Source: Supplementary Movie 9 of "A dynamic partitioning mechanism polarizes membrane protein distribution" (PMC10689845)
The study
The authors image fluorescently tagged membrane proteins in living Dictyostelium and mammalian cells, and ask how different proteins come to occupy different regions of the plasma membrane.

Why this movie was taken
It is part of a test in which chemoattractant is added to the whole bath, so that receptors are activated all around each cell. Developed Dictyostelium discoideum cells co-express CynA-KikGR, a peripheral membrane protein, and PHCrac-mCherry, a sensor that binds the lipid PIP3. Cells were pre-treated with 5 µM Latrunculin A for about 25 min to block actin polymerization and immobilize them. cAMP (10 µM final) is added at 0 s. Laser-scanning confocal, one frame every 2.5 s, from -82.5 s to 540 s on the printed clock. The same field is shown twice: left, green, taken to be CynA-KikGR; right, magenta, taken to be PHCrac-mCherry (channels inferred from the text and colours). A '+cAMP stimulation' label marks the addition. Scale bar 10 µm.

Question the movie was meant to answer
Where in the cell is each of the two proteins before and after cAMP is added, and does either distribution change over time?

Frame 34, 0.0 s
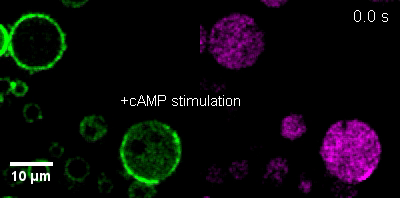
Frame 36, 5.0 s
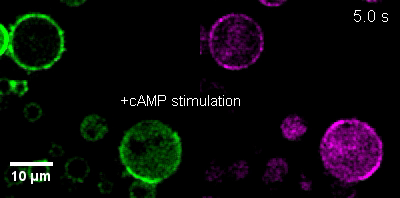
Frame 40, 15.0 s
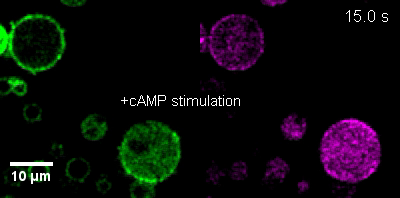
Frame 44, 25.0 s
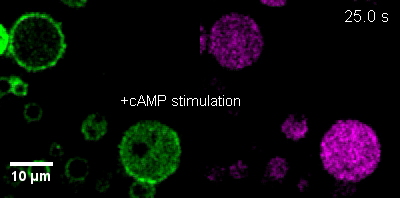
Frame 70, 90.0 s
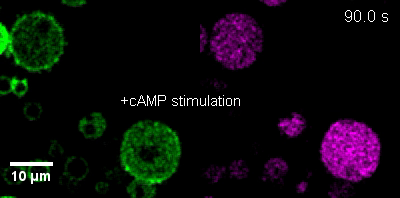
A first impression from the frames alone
CynA leaves the upper cell in two phases, most of it after PIP3 has cleared. Frames: cytosolic CynA about doubles by 25 s, pauses until about 42 s, then rises to more than three times resting by about 110 s, while PHCrac is cytosolic throughout the second phase. The rim becomes thin and beaded. A single lipid switch driven by PIP3 would not give a second release with low PIP3. Inference: there may be two CynA pools or binding modes, or a slower second signal such as persistent receptor output, a fall in PI(4,5)P2 or surface charge, or a modification of CynA.

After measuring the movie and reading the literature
Rear protein keeps leaving after PIP3 signal ends
In one of the two amoebae that could be measured in this movie, the rear-marking protein CynA kept leaving the membrane for more than a minute after the PIP3 signal had gone, perhaps after a brief pause; the other cell did it all in one early step, and the paper already plots what appear to be these same curves.

When cAMP floods these immobilised cells, the PIP3 sensor jumps to the membrane and the rear protein CynA falls off. The claim was that the upper cell releases CynA in two steps, mostly after PIP3 has gone.

First, the limits. One of two measurable cells does this; the lower cell finishes within about 15-20 s. A cut-off third cell shows an early rise and no late climb. No PI3-kinase inhibition, back-lipid sensor or photoconversion was available, so the cause is untested.

The late release in the upper cell is real. The sensor's rim-to-cytosol ratio is back at rest by 25 s and stays there. By then only about a third of the eventual rise in cytosolic CynA has happened; the rest accumulates until about 125 s while the rim dims. Radius and sensor cytosol are steady and the change later reverses. Display clipping makes fold changes meaningless, but not the timing.

The pause is less secure. Cytosolic CynA is nearly flat from 22.5 to 35 s, the rim to about 45 s. The rim prefers two phases in every window tested; the plain cytosol trace prefers them strongly with data to 80 s, barely to 110 s and not to 130 s. Bootstrap p values run from 0.059 to 0.010.

Could PIP3 alone drive it? I fitted a one-pool model to each cell. In the upper cell the PIP3 pulse alone fails (rms 7.97) and a persistent input fits (rms 1.27), without needing a PIP3-linked part. In the lower cell the PIP3 pulse alone is the better account (1.90 against 2.32). So the first reader is right that this cell's CynA does not simply follow PIP3, but two pools are not shown and one slow signal suffices. PKBR1 and cAR1, one cell each, show no comparable release.

The source paper contains this. Fig. 3b shows CynA staying cytosolic after the sensor recovers, without a pause in the mean; the text says the time courses differ and CynA adapts more slowly. Supplementary Fig. 8a plots four cells; Cell #2 matches ours (correlation 0.97 over ten points read by eye), shoulder and late climb included. Two of four climb late. PTEN's mean has two peaks.

The nearest other paper opened shows cAMP removing PTEN from the membrane in cells without PIP3. The Ras-PI(3,4)P2 paper could not be opened. What is left is a modest question: do many cells have two separable CynA releases?

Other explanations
(1) Continuous slow release in this cell with a chance pause: about 35%. For: cytosol p = 0.059, BIC preference vanishing as the fit window grows to 130 s, persistent-only model fits, and the 15-cell mean in Fig. 3b has no pause. Against: rim pause (BIC 13-22 for two phases in all windows). It leaves late release intact. (2) Two CynA pools or binding modes: about 15%; one pool with two inputs gives the same curve and nothing here separates them. (3) Focus drift, bleaching or display scaling: under 10% for the late rise; radius and PHCrac steady, change reverses, lower cell flat, no saturated core pixels. Clipping spoils folds, not timing after 20 s. The resting rim has 1.1% saturated pixels against 0 later, so the rim fall is slightly underestimated. (4) Residual PIP3 below detection: about 10%; the rim/cytosol ratio is at rest by 25 s, but PHCrac cytosol returns fully only at about 40 s. (5) Dark vacuoles entering the plane may shape the pause slightly, not the rise. Percentages are judgements and overlap.

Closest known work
Nearest: PMC10689845 (source, opened): same protein, stimulus and apparently same cell plotted; what is left as new is only naming the pause and showing that the PHCrac pulse alone cannot fit this one cell. PMC6203803 (opened, passages): cAMP transiently takes PTEN off the membrane in pi3k1-5-null cells that make no PIP3, so PIP3-independent release of a back protein is known; different protein, 0-20 s window. PMC8855053 (opened, passages): Teep1 leaves in 5-10 s and returns in about 30 s, and also responds in latrunculin; CynA here stays off for minutes. It calls PHCrac a PIP3/PI(3,4)P2 reporter. PMC12380181 (opened, passages): review, mutual inhibition between Ras and several anionic lipids including PI(3,4)P2. PMC3969243 (opened, passages): PI(4,5)P2 supply is needed for most cAMP responses; no CynA. PMC6166812 (Li et al. 2018, Ras-PI(3,4)P2 feedback): could not be opened, title seen only in a reference list; it may hold CynA kinetics I could not check.

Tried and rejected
Scripts failed in checks (rim fit) and 23 and were rerun. Automatic segmentation failed in 4 frames at 5-12.5 s, when PHCrac left the cytosol; circle interpolated. No repeated frames; no saturated pixels in the core. Clipped black tested with a censored-normal estimate: timing unchanged from 20 s on. Other CynA objects (top-edge cell, left-edge cell, small cell) were cut off, saturated or vesicle-like; the top-edge core went 36.7 to 58.7 at 20-25 s and then fell to 42.6 at 37-45 s and 47.5 at 105-115 s, which if trusted shows no late climb and speaks against generality. Going against a second phase: cytosol BIC at the 130 s window, lower cell, Fig. 3b mean.

